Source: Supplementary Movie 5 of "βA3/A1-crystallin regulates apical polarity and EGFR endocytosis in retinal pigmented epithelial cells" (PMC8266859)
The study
The authors compare mice lacking Cryba1, the gene for βA3/A1-crystallin, in the RPE with floxed controls, and test what this protein does in RPE polarity, EGFR signalling and clathrin-mediated endocytosis.

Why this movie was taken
It is the control (Cryba1 fl/fl) member of a control/knockout pair. An RPE-choroid-sclera flatmount from a 2-month-old mouse was infected with adenoviruses for clathrin light chain A (CLTA-FAP, shown green), mCherry-FNBP1 (red; FNBP1 is a mediator of clathrin-coated pit fission) and LifeAct-TagGFP2 (F-actin; not listed among the displayed colours). It was serum-starved, given EGF, and imaged live by TIRF microscopy with the apical surface gently pressed on the coverslip. Single panel. Images every 400 ms for 200 s, about 500 frames; played at 100 ms per frame. No printed clock or scale bar; exact delay after EGF not stated.

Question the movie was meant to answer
How do clathrin and FNBP1 signals behave over time at the apical membrane of control RPE after EGF, and how do they relate in space?

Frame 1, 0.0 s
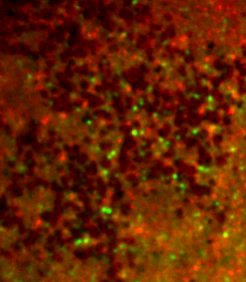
This is the apical face of the retinal pigment epithelium, the surface that in the eye bears microvilli and meets photoreceptor outer segments. In other cells, ligand-bound EGFR can be gathered by adaptors into clathrin-coated pits, which deepen and pinch off within tens of seconds to a couple of minutes. FNBP1 (FBP17), an F-BAR protein, binds curved membrane and helps bring in dynamin and the actin-nucleating machinery that cut the neck. Its timing is not a simple late burst: in cultured fibroblasts it is recruited both before and after scission and peaks after it (PMC3062526). This control tissue keeps βA3/A1-crystallin, so it gives the baseline for how clathrin and FNBP1 come and go after EGF.

The membrane already carries clathrin assemblies: CLTA is concentrated in scattered small puncta, some in close pairs, consistent with coated pits or small clusters of them. FNBP1 is spread more broadly, as a hazy pool with brighter patches. Some puncta contain both proteins, but many clathrin-rich spots have little FNBP1, and some strong FNBP1 patches sit beside them, which could mean pits at different stages or simply crowding of two common structures. One frame cannot separate growing pits from stable ones. The dark gaps are probably membrane lying beyond TIRF's shallow reach, or organelles excluding the probes, so uneven contact could also shape this pattern.

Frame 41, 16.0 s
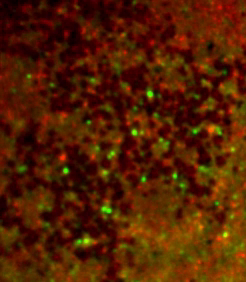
Clathrin at the apical membrane is now showing two behaviours: a stable set of assemblies, and a smaller set that turns over within seconds. Nearly all the bright CLTA puncta, including the close pairs, hold their place and most of their brightness for the whole 16 s, so they are long-lived pits or plaques, or pits only partway through their cycle. One bright punctum is lost at about 9 s; internalisation, uncoating or movement out of TIRF reach would look the same here.

Three CLTA spots arrive suddenly. The first, now the brightest single punctum, goes from background to full brightness between two consecutive images at 11.2 s and then stays; two more follow at about 15 and 16 s. Pits in other cells usually gain clathrin over tens of seconds, so a step this abrupt suggests a preformed coated structure entering TIRF reach, such as a docking carrier or a coated patch of the uneven, gently pressed surface coming into contact, rather than a new pit growing in place.

FNBP1 does not flare with these arrivals, though a little borders the first. Elsewhere, a CLTA spot strengthens from about 5 to 8 s beside a persistent FNBP1 patch, adjacent rather than coincident.

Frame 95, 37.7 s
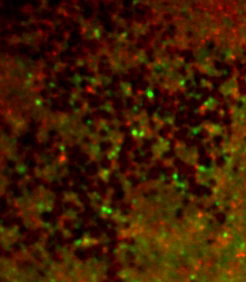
Clathrin at the apical membrane keeps its stable set while a brief population comes and goes around it. The central and lower close pairs still hold their place after nearly 38 s, and the brightest single punctum, which arrived in one step at 11 s, has stayed for 26 s, so a sudden arrival is not always a brief one. By contrast, the two puncta that were bright at 16 s are gone by about 18 and 20 s. Two new ones appear together at about 22 to 24 s: one is lost by 26 s, the other disappears at about 32 s. Such short visits fit coated carriers touching the TIRF zone or abortive pits better than a full pit cycle, though the loss alone cannot show internalisation.

Other sites gain CLTA and keep it: one faint site jumps up at about 23 s and is still bright at 34 s, and the dim partner in the central pair nearly doubles by 31 s, as a growing or refilling pit would.

FNBP1 brightens beside one strengthening CLTA patch from about 30 s, and also transiently at a spot with little CLTA. The strong signals remain mostly separate, with no clear FNBP1 burst as clathrin disappears.

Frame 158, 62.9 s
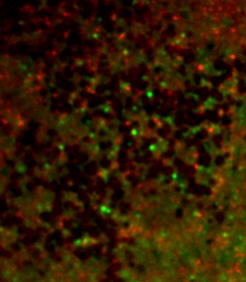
Individual clathrin assemblies at the apical membrane now part company: in the central close pair, one CLTA punctum persists while its neighbour, still clear at about 46 s, is largely lost by 48 to 50 s. This separate fate suggests two sites, and the neighbour's loss after a sustained presence fits pit internalisation or uncoating better than the briefer visits do. FNBP1 shows no burst there at the 0.4 s sampling, though a weak one could be missed. The lower pair endures to nearly 63 s, and the brightest single punctum has now stayed for 51 s, as slow pits or plaques would.

At about 61 s another strong CLTA punctum arrives near the central pair, reaching full brightness within a second and without FNBP1, again more like a preformed coated structure than a pit growing in place. A further CLTA spot is bright at about 39–46 s, absent at 50–54 s, bright again at 57–60 s and nearly gone by 62.9 s. This probably reflects a reused site or a coated carrier returning to the TIRF zone.

FNBP1 follows its own timing: one patch fades by about 50 s while its CLTA neighbour remains, and another strengthens from about 46 s beside a weak CLTA patch. The two proteins still show little synchrony.

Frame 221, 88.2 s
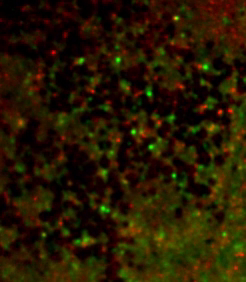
At one small site the apical membrane gathers clathrin and FNBP1 together, and both then leave, the first real overlap with a fission-like course. FNBP1 is there first; CLTA joins it at about 67 s, FNBP1 strengthens to its peak on top of the clathrin at 72–75 s, clathrin is gone by 76 s, and FNBP1 drops by 78 s before recovering within about 4 s. A clathrin stay of only 9 s is short for a whole pit cycle, so this may be the end of one or a coated carrier that met FNBP1-rich membrane. CLTA returns to the same site within about a second at 87 s, which suggests reuse.

Elsewhere, clathrin arrives next to an existing FNBP1 patch. FNBP1 is concentrated there at 62.9 s and weakens from about 64 s; a bright CLTA punctum then appears just beside it at 72 s and stays through 88.2 s, with FNBP1 still at its edge. The FNBP1 patch may mark curved or actin-rich membrane where pits tend to form, or an earlier event. The punctum fills in within about a second, so a docking coated structure fits better than slow pit growth.

Other CLTA sites light up by 84–88 s, one already fading by 88.2 s. The lower pair persists, now for 88 s. FNBP1 flickers beside the brightest long-lived punctum late on, without clathrin loss.

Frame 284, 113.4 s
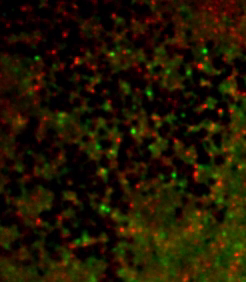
At one site, clathrin now gives way to FNBP1, in an order that fits pit fission. The CLTA punctum that arrived there at 72 s remains bright to 101 s, with FNBP1 at its edge, and is then lost within about a second at 102 s. FNBP1 begins to brighten just before this loss, peaks about 4 s after it and is strong again at 113 s. FNBP1 outlasting the clathrin does not argue against fission: in fibroblasts its recruitment peaks after scission (PMC3062526). Yet FNBP1 sits to one side, had been there before the clathrin and lingers, so it may instead mark remodelling membrane or a site about to be reused.

At the overlapping site seen earlier, clathrin that returned at 87 s is lost at 105 s, and FNBP1 flashes there for about a second just afterwards, though FNBP1 flickers widely now.

Just beside the first site, new CLTA appears at about 95 s and persists. Two neighbouring spots light up briefly at about 94–97 s, again like touching carriers. The central punctum that arrived at 61 s fades gradually without an obvious FNBP1 burst, so the handover is not universal. The lower pair endures to 113 s. FNBP1 foci also become more numerous from about 98–105 s, many with little CLTA. The diffuse FNBP1 pool has fallen smoothly to a third of its starting level, probably by bleaching, which helps to uncover them; clathrin puncta do not sharpen at the same time, so a focus change alone is a poor explanation.

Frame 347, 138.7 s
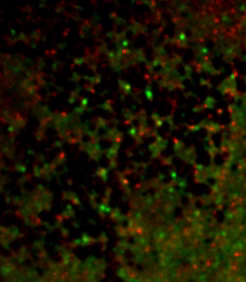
FNBP1 keeps joining sites on the apical membrane while clathrin stays, which argues against it acting there only as a single brief burst that ends the clathrin assembly. Near one cluster, CLTA arrives within about a second at 117 s, FNBP1 brightens beside it by 125.9 s, and both remain at 138.7 s. Lasting clathrin does not rule out scission, because in fibroblasts a vesicle can bud while the coated structure persists (PMC3062526); without a scission marker, this site cannot tell.

The order also reverses: next to an existing FNBP1 patch, CLTA strengthens by 130.3 s and partly overlaps FNBP1 through 138.7 s. Like the earlier case, this suits a pit forming at a site already prepared or reused.

A separate FNBP1 focus is strong at 113 s, nearly lost by 122 s and strong again, now clustered, at 134.7 s. The adjacent CLTA spot fades and recovers before disappearing by 138.7 s. FNBP1 foci across the field lose about a quarter of their strength at about 118 s while clathrin puncta do not, so this dip belongs to FNBP1 or its imaging channel rather than to membrane contact.

Another CLTA punctum arrives at about 123 s and stays, one more is bright from about 136 s and another by 138.7 s, and the lower pair still endures, probably as slow pits or plaques.

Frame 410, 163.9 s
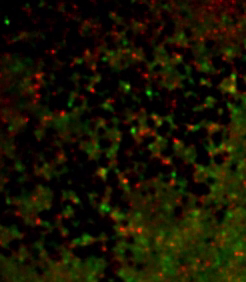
Clathrin is lost at one site a few seconds after FNBP1 has visited beside it, but the link is weak. FNBP1 is strongest next to a CLTA punctum at about 139–145 s and gone from there by 147.1 s; the clathrin stays bright to 151.5 s and vanishes within about a second at 152 s. FNBP1 had already come and gone at that same neighbouring spot around 104–113 s and 134 s without loss of this clathrin, and it is absent at the loss itself, so it is more likely visiting adjacent membrane than cutting this pit. Beside a long-lived CLTA punctum, two FNBP1 foci are prominent at 147–151 s and largely gone by 159.5 s, yet the clathrin stays, so FNBP1 recruitment nearby does not reliably end an assembly.

Two CLTA puncta bright at 138.7 s are gone by 142.7 s, and single spots are seen for about 4 s each from 141.5 and 151 s, again like touching carriers. Another arrives at 142 s and remains at 163.9 s with little FNBP1. FNBP1 also holds a pair of foci for 25 s without a clear CLTA punctum, strengthening the case for a separate pool. The lower CLTA pair still endures.

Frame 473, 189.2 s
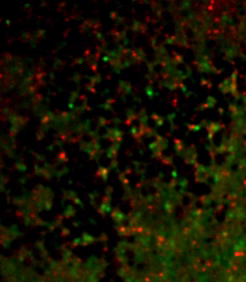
Clathrin is still lost from the apical membrane without an FNBP1 burst: one CLTA punctum remains bright through about 187 s and falls to background within about 1.5 s, and FNBP1 stays low there in every 0.4 s image around the loss. That loss could be internalisation, uncoating or movement out of TIRF reach.

FNBP1 more often builds up beside clathrin that stays. A focus reappears by 168.3 s near a CLTA punctum of the central cluster and persists to 189.2 s; the clathrin dims but remains. At another site, CLTA strengthens by 172.3 s against existing FNBP1, and the two stay side by side. This again suggests FNBP1 marks neighbouring curved or actin-rich membrane, though actin itself is not displayed.

A separate FNBP1 focus strengthens by 168.3 s and lasts over 20 s with little CLTA. FNBP1 foci flicker in contrast from image to image, more than clathrin does, so their second-by-second changes are a poor guide to recruitment.

A bright CLTA punctum arrives in a step at 164 s, with almost no FNBP1, and stays to 189 s. Single spots that last 3 to 6 s, one until about 167–172 s and another at 175–177 s, resemble touching carriers. The lower pair endures.

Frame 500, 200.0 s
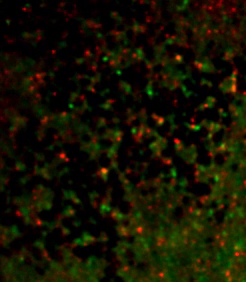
FNBP1 now both joins and leaves the neighbourhood of clathrin that stays, so the two proteins exchange independently here. In the central cluster, a strong FNBP1 focus is present through about 196 s and lost within a second, yet the CLTA punctum nearby remains. Close by, FNBP1 spreads onto a CLTA spot by 190.8 s, and the two overlap to 200 s without loss of clathrin. Another clathrin-FNBP1 pair stays side by side throughout. FNBP1 may be binding repeatedly to the pit edge or to adjacent curved membrane.

A CLTA punctum arrives within about a second at 189 s and lasts to the end with little FNBP1, while another spot is seen only at 192.8 s, again like a touching carrier. The lower pair endures to 200 s, dimmer as the probes bleach.

Across the movie, control membrane shows frequent abrupt clathrin arrivals and losses beside stable assemblies. FNBP1 overlaps clathrin at a minority of sites and otherwise keeps its own foci, with only a few partial fission-like sequences. Without cargo or a scission marker, EGFR uptake is not shown directly.

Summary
Control RPE keeps a mixed clathrin population at its apical membrane after EGF. Of 33 bright CLTA puncta at the start, 31 keep over half their signal at 16 s and about 15, including the lower close pair, are never lost over 200 s, as slow pits or plaques would be. Around them clathrin turns over abruptly. About 120 CLTA arrivals stand out, most of them largely complete within a second. Of those before 160 s, over half are gone within 6 s, like carriers touching the TIRF zone or abortive pits; some stay tens of seconds (one from 72 to 102 s), and one that arrives at 11 s lasts to the end. Slow filling, as expected of a pit growing in view, is less common.

FNBP1, known elsewhere to bind curved membrane and help recruit fission machinery, starts as a broad pool with brighter patches. The pool falls smoothly to about a fifth, probably by bleaching, and foci become more numerous from about 98–105 s. Many FNBP1 foci persist for tens of seconds.

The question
The movie answers this partly. Clathrin is dynamic around a persistent set. In space, most bright CLTA puncta have no strong FNBP1 focus on or beside them. Coincidence is still about three times chance in the first half and six times in the second (3 and 9% of puncta, against about 1%); close contact is modestly above chance, and more distant neighbours are no commoner than chance. In time, averaging 81 abrupt clathrin losses shows FNBP1 slightly raised on the clathrin in the last few seconds and falling with it, without a burst beside it. The rise is small enough that signal leaking between channels could contribute. Individual fission-like sequences are few: joint rise and fall at 67–78 s, and clathrin loss at 102 s with FNBP1 peaking about 4 s later, which resembles the post-scission peak seen in fibroblasts (PMC3062526). The loss at 152 s is a weaker case. Counterexamples include clathrin lost without FNBP1 (187–189 s) and clathrin outlasting FNBP1 (196 s), although scission can leave clathrin behind (PMC3062526). In the paired knockout movie, the same measure finds fewer abrupt clathrin arrivals and losses (39 and 43, against 119 and 92) and coincidence that is higher early but similar late. This agrees with slower turnover, but it is one field each with different display scaling. Without labelled cargo or a pre-EGF period, EGFR uptake and an EGF effect are not shown.

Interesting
First, most clathrin arrivals are too abrupt for coat growth. They may be coated vesicles docking, or pits on an uneven, microvillus-bearing surface coming into contact. The steps are well supported; their cause is not. A membrane dye imaged together with AP2, which marks plasma-membrane pits, would separate these.

Second, FNBP1 sometimes precedes clathrin: before 67 and 72 s at two sites, and before strengthening at 130 and 172 s at others. FNBP1 may mark membrane prepared for pits, or remain from an earlier pit. Confidence is moderate for the order and low for cause. Tracking with an adaptor marked and FNBP1 depleted would test this.

Third, many FNBP1 foci carry little CLTA, and about 20 of these last over 100 s. They may be actin-rich membrane, perhaps microvillar bases, clathrin-independent uptake sites or caveolae, where FBP17 is found in other cells (PMC6925243). Confidence in a separate pool is fairly high, since it recurs across the field. Displaying LifeAct, adding caveolin and cargo markers, and blocking Arp2/3 would distinguish these.

